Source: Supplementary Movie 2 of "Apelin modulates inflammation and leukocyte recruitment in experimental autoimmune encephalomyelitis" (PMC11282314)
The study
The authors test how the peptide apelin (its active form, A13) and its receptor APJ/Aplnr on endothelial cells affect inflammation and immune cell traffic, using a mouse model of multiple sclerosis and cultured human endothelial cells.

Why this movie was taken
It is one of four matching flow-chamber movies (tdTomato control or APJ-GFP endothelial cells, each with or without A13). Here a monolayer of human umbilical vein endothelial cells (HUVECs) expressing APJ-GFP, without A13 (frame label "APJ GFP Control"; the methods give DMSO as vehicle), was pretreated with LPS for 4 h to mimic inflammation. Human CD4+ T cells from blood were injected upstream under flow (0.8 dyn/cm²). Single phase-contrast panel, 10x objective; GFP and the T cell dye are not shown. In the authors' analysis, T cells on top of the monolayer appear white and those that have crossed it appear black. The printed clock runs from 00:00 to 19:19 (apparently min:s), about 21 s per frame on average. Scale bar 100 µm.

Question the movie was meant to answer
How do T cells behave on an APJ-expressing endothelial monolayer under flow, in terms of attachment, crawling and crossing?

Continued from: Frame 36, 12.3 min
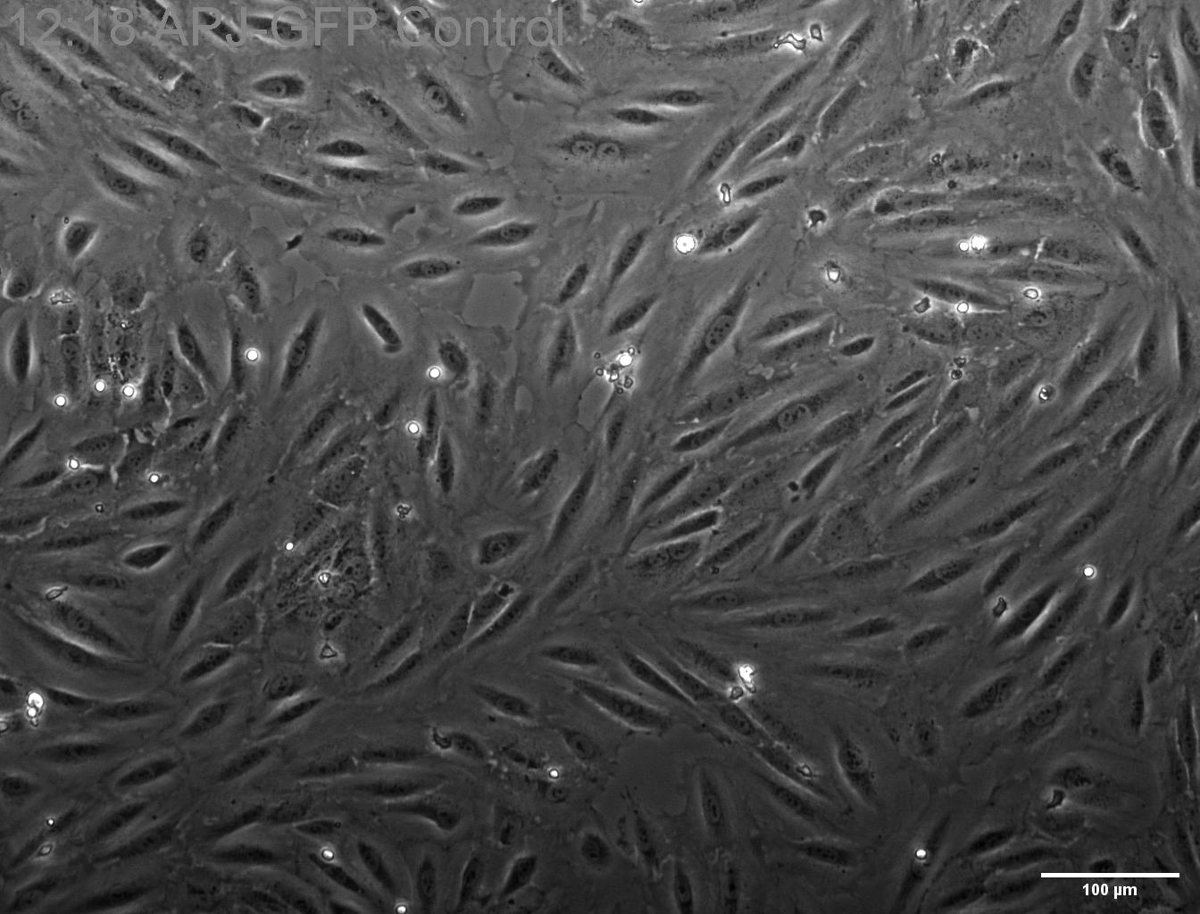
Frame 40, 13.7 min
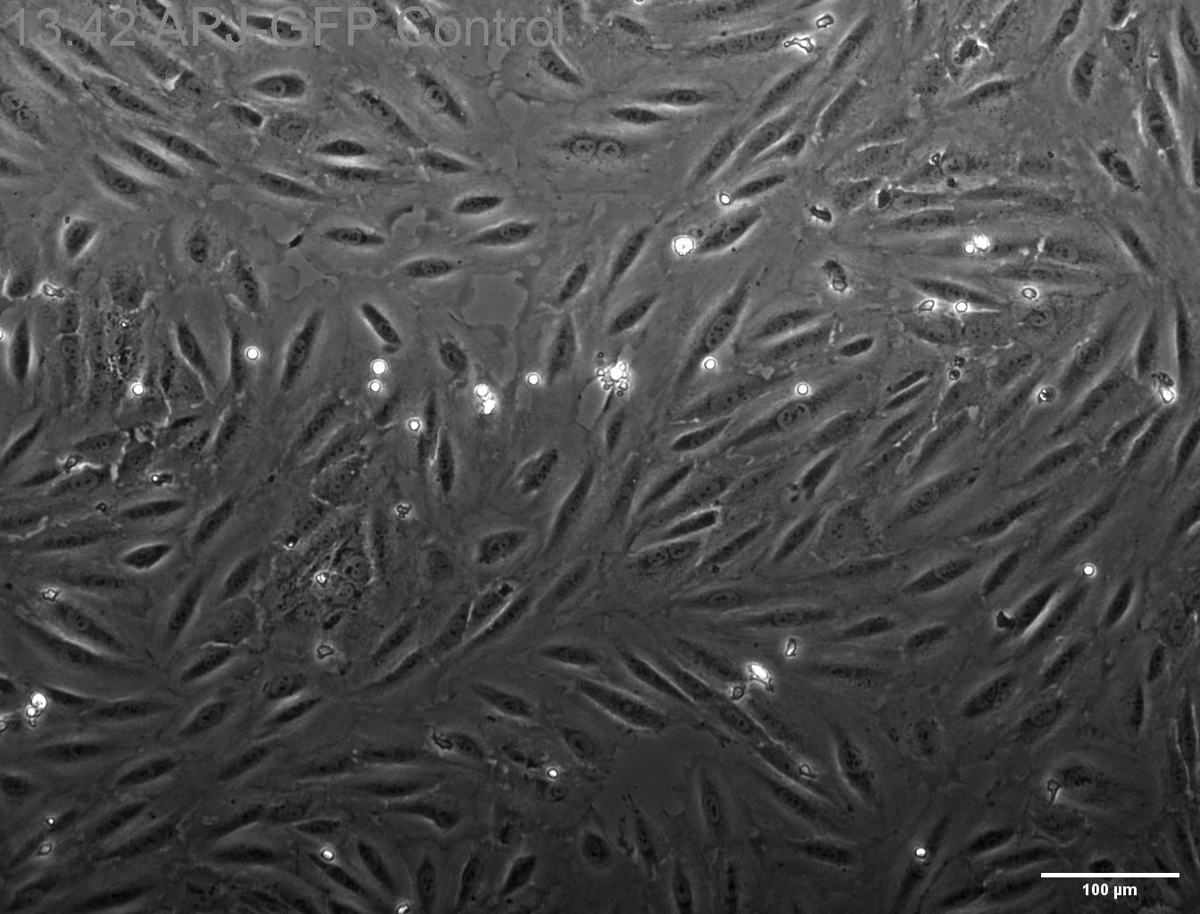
Late in the run, rolling, firm adhesion and probable crossing proceed side by side on the inflamed endothelium. A round T cell held in the patchy area for about four minutes lets go after 12.3 min. Two newcomers follow it, covering about 125 µm in 21 s, and together they probably form a train of rollers. Two round cells touch or near the dying HUVEC at the centre at 13.3 min but leave within a frame, so its remains do not hold them. Preserved round shapes and varying steps fit transient bonds, probably selectin or VLA-4–VCAM-1.

Other adherent cells change gradually. In the left half of the sheet, two round T cells lose their bright discs in place while dark bodies grow around them from about 12.6 to 13.0 min, two further candidates for crossing. Over the upper right sheet, one bright-edged cell darkens and lengthens; another nearer the centre becomes round and bright again, so flattening is reversible.

The endothelium is itself turning over. In the upper right sheet, a HUVEC whose chromosomes had lined up in a plate starts to separate them at about 13 min, while the dying HUVEC contracts into a bright, blebbed cluster.

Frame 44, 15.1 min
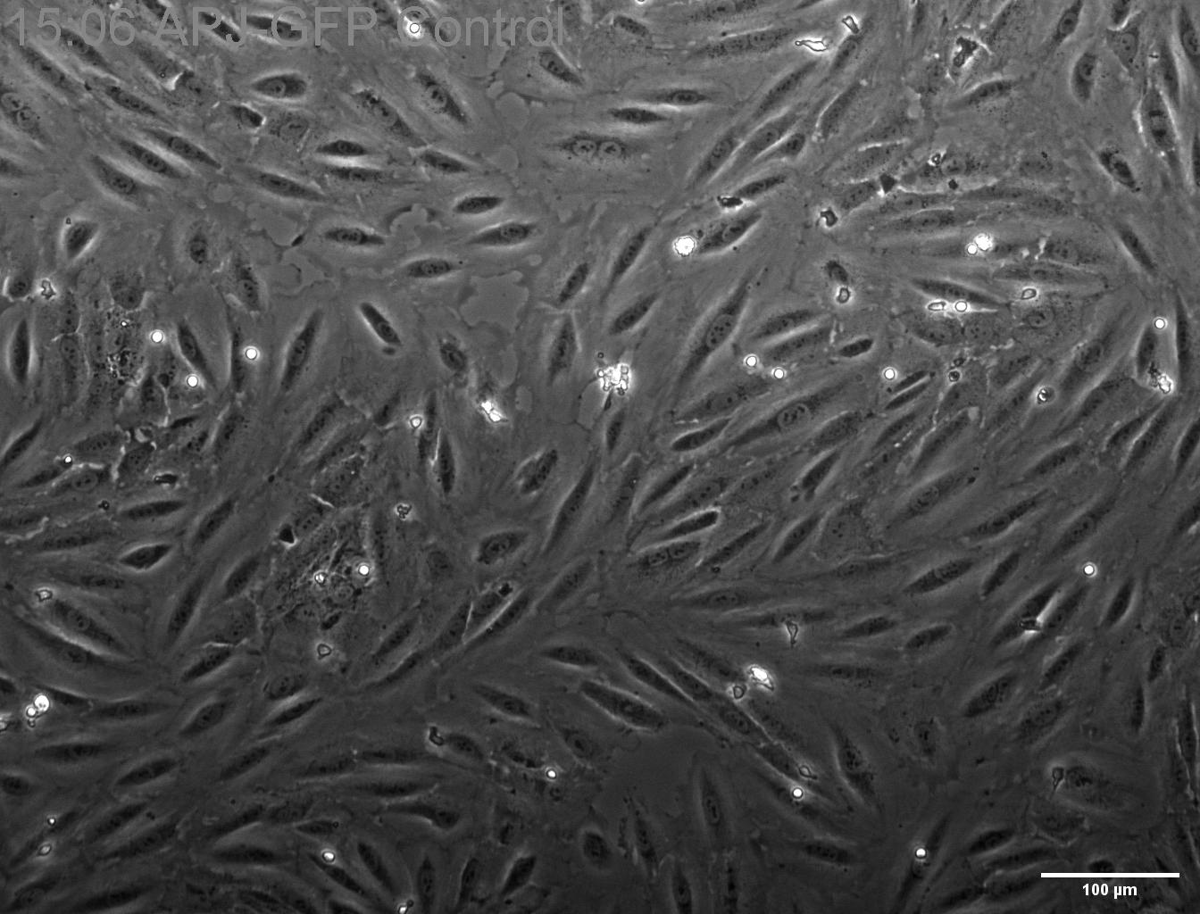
A T cell at the edge of a spindle-shaped HUVEC, near the upper centre, now gives one of the clearest candidates for crossing. This is the cell that first flattened beside the persistent clump and crawled away from it. It is bright and round at 13.7 min, then its bright area shrinks stepwise to a dot as a dark, elongated body grows around it, nearly all dark by 15.1 min. A round cell in the lower left completes the same change, losing its last bright dot by 14.8 min. Gradual replacement over a minute or more fits the cell body passing beneath the endothelium. Spreading on top remains possible, since earlier cells darkened reversibly.

The rolling train breaks up: several round cells advance about 40 to 85 µm in 21 s. Ahead of them, a probable match creeps about 9, then 19 µm, before holding within about 2 µm for 40 s, as if rolling bonds gave way to integrin arrest. Another round cell stops about 20 µm away. Flattened cells shift about 10 to 15 µm, one of them across the flow.

In the dividing HUVEC the two chromosome sets are now well apart (anaphase).

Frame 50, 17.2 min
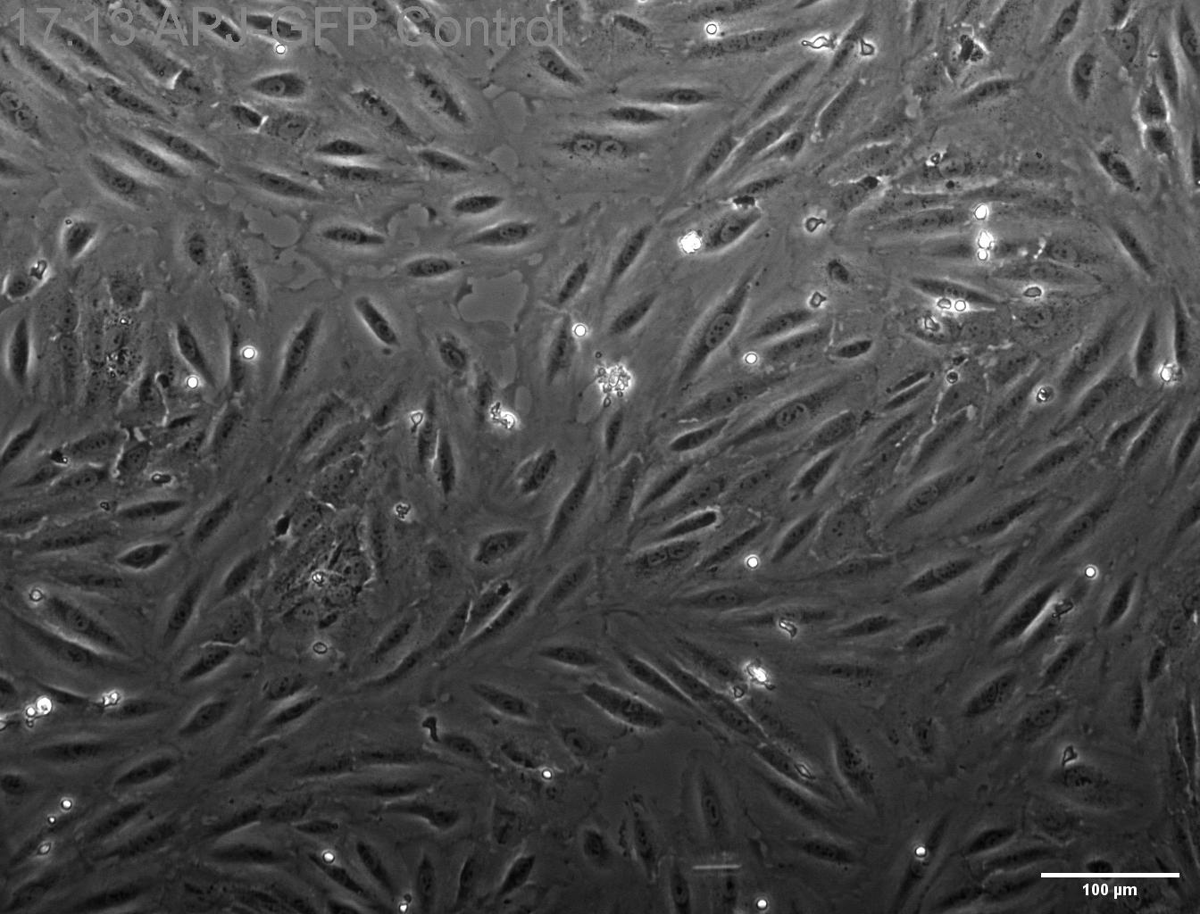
Two T cell programmes run side by side on the inflamed endothelium: flattened cells crawl against the flow while round cells still yield to it. Over the upper right sheet, two neighbouring flattened cells advance about 10 and 19 µm upstream in two minutes, changing outline as they go. Shear opposes this, so actin must drive it. In other work, human CD4+ T cells on inflamed HUVECs crawl upstream only while LFA-1 can bind ICAM-1 [PMC6527389], which probably applies here.

Meanwhile two probable rollers, both round, cross the sheet in steps of roughly 7 to 80 µm per 21 s, each nearly stopping once before moving on. Of the two round cells that had stopped about 20 µm apart, one holds but the other leaves, so that stop was only a pause.

A further crossing candidate appears at an endothelial border on the left. The cell that had rounded up again after long being dark now shrinks to a bright dot while a dark body grows beside it from 15.5 min. The candidate at the spindle-shaped HUVEC's edge stays dark and shifts about 10 µm along it.

The dividing HUVEC pinches into two daughters by 17.2 min, a new streak pair confirms continuing flow, and the dying HUVEC remains a blebbed cluster.

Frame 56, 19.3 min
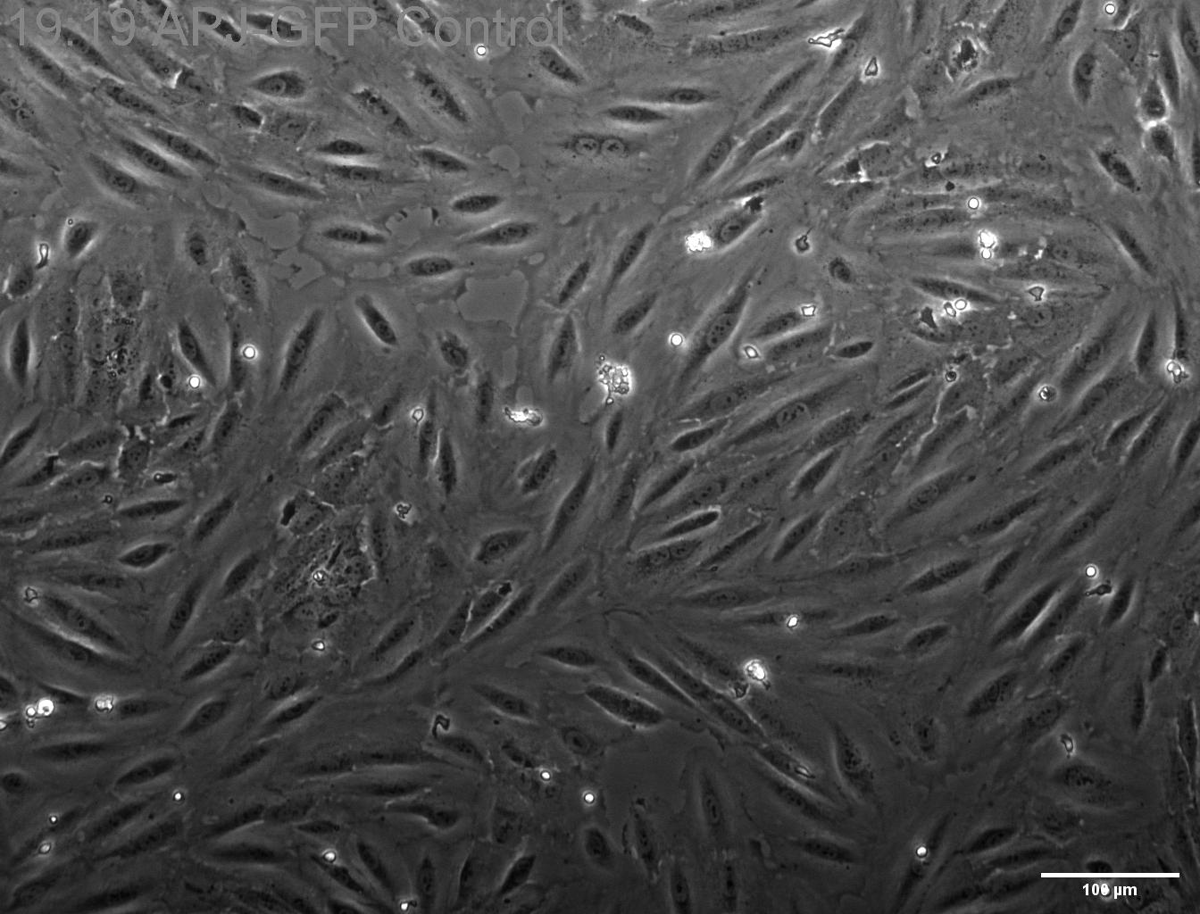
By the end of the run, T cells on the inflamed endothelium still roll, arrest, polarize and crawl side by side. One round cell over the central right sheet, held within about 2 µm, turns angular in place after about 18.3 min, probably as integrin engagement drives actin-based spreading. The two upstream crawlers now move about 9 and 16 µm mostly across the flow, with only a slight upstream drift. Two other flattened cells round up and brighten in place, so spreading remains reversible.

Loose grips fail gradually. A round cell near the dying HUVEC creeps about 2 to 7 µm per frame, then moves about 25 µm per frame, as if its bonds give way. Another roller passes a held T cell without stopping.

The stepwise crossing candidates do not turn bright again: four remain dark, a fifth loses its last bright dot on the left, and a sixth keeps a small bright spot, as if stopped part-way. In the upper right sheet, a bright-edged cell turns dark and irregular, perhaps a seventh. Crossing is thus probable but not proven.

One HUVEC has died and another has divided, and lamellae have reshaped the gaps in the patchy area; elsewhere the sheet holds. Any apelin effect needs the A13 movie.

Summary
LPS-inflamed HUVECs capture T cells from flow through bonds of increasing strength. From other work, selectins and VLA-4–VCAM-1 slow the cells, activated integrins arrest them, and LFA-1–ICAM-1 supports crawling; none of these molecules is visible here. The sheet began nearly bare of T cells, and the bolus arrived at about 2.1 min. The first compact cells were gone one frame later, but at least five held from 2.5 to 2.8 min. By 4.2–4.6 min the stream thinned while about ten round cells stayed in place. Some cells had begun to turn grey or dark from about 3.2 min, probably by spreading, and by 5.6 min several crawled about 9 to 14 µm per minute in different directions. From then to 19.3 min, flattened cells crawled, some against the flow, while round cells held, slipped or rolled in bursts. From about 7 min on, six cells replaced their bright disc stepwise with a dark body, so crossing is probable. The endothelium was not static: one HUVEC collapsed into blebs from 8.4 min, probably by apoptosis, and left a gap; another divided (about 13–17 min); and lamellae reshaped the older gaps. HUVECs collapse in the same way in the tdTomato control and APJ A13 movies, so this is not special to one condition.

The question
The movie answers this partly. Attachment is clear: many contacts are transient, a subset arrests, and even a cell held for about four minutes can let go (2.1–4.6 and 8.8–12.6 min). Crawling is also clear, because shape-changing cells move across and against the flow (5.6–7.7 and 15.1–19.3 min). Crossing is probable but not proven. Six cells, several at the edges of HUVECs, shrink to a bright dot as a dark body grows over about one to three minutes (two at 7–9 min, two at 12–15 min, two at 14–18 min). None regains its disc by 19.3 min, although one keeps a small bright spot. Phase-dark contrast is the usual sign of a crossed cell [PMC4155837; PMC5502317]. Because other T cells here darken and brighten again, crossings should not be counted from a single frame. One control movie cannot show what APJ or A13 changes; that needs the matching movies and quantification.

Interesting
First, darkness alone is reversible: one cell stayed dark from about 4 to 10 min, became round and bright by 12.3 min, and only later went through the stepwise change. Cells may flatten and retract while probing, or return from beneath the sheet. I am confident of the contrast change, not its cause. Confocal z-stacks with labelled T cells and VE-cadherin would tell, and would test the white/black scoring.

Second, some flattened T cells crawl upstream (15.1–17.2 min), then mostly across the flow. In other work on inflamed HUVECs, CD4+ T cells also start upstream before becoming random, need LFA-1 to do so, and cross faster when they go upstream [PMC6527389]. Active movement is fairly certain here; its purpose is a guess. Blocking LFA-1, Mac-1 or VLA-4 separately and tracking direction at several shear rates would test the mechanism.

Third, neighbours under similar flow differ: by 12.3 min one of an adjacent pair flattens while the other stays round, and rollers pass held cells. Variation in T cell integrin activation or in local endothelial ligands could explain this. The difference is clear, its source open. Activation-specific integrin antibodies, with VCAM-1, ICAM-1 and APJ-GFP imaged in the same field, could separate the two.

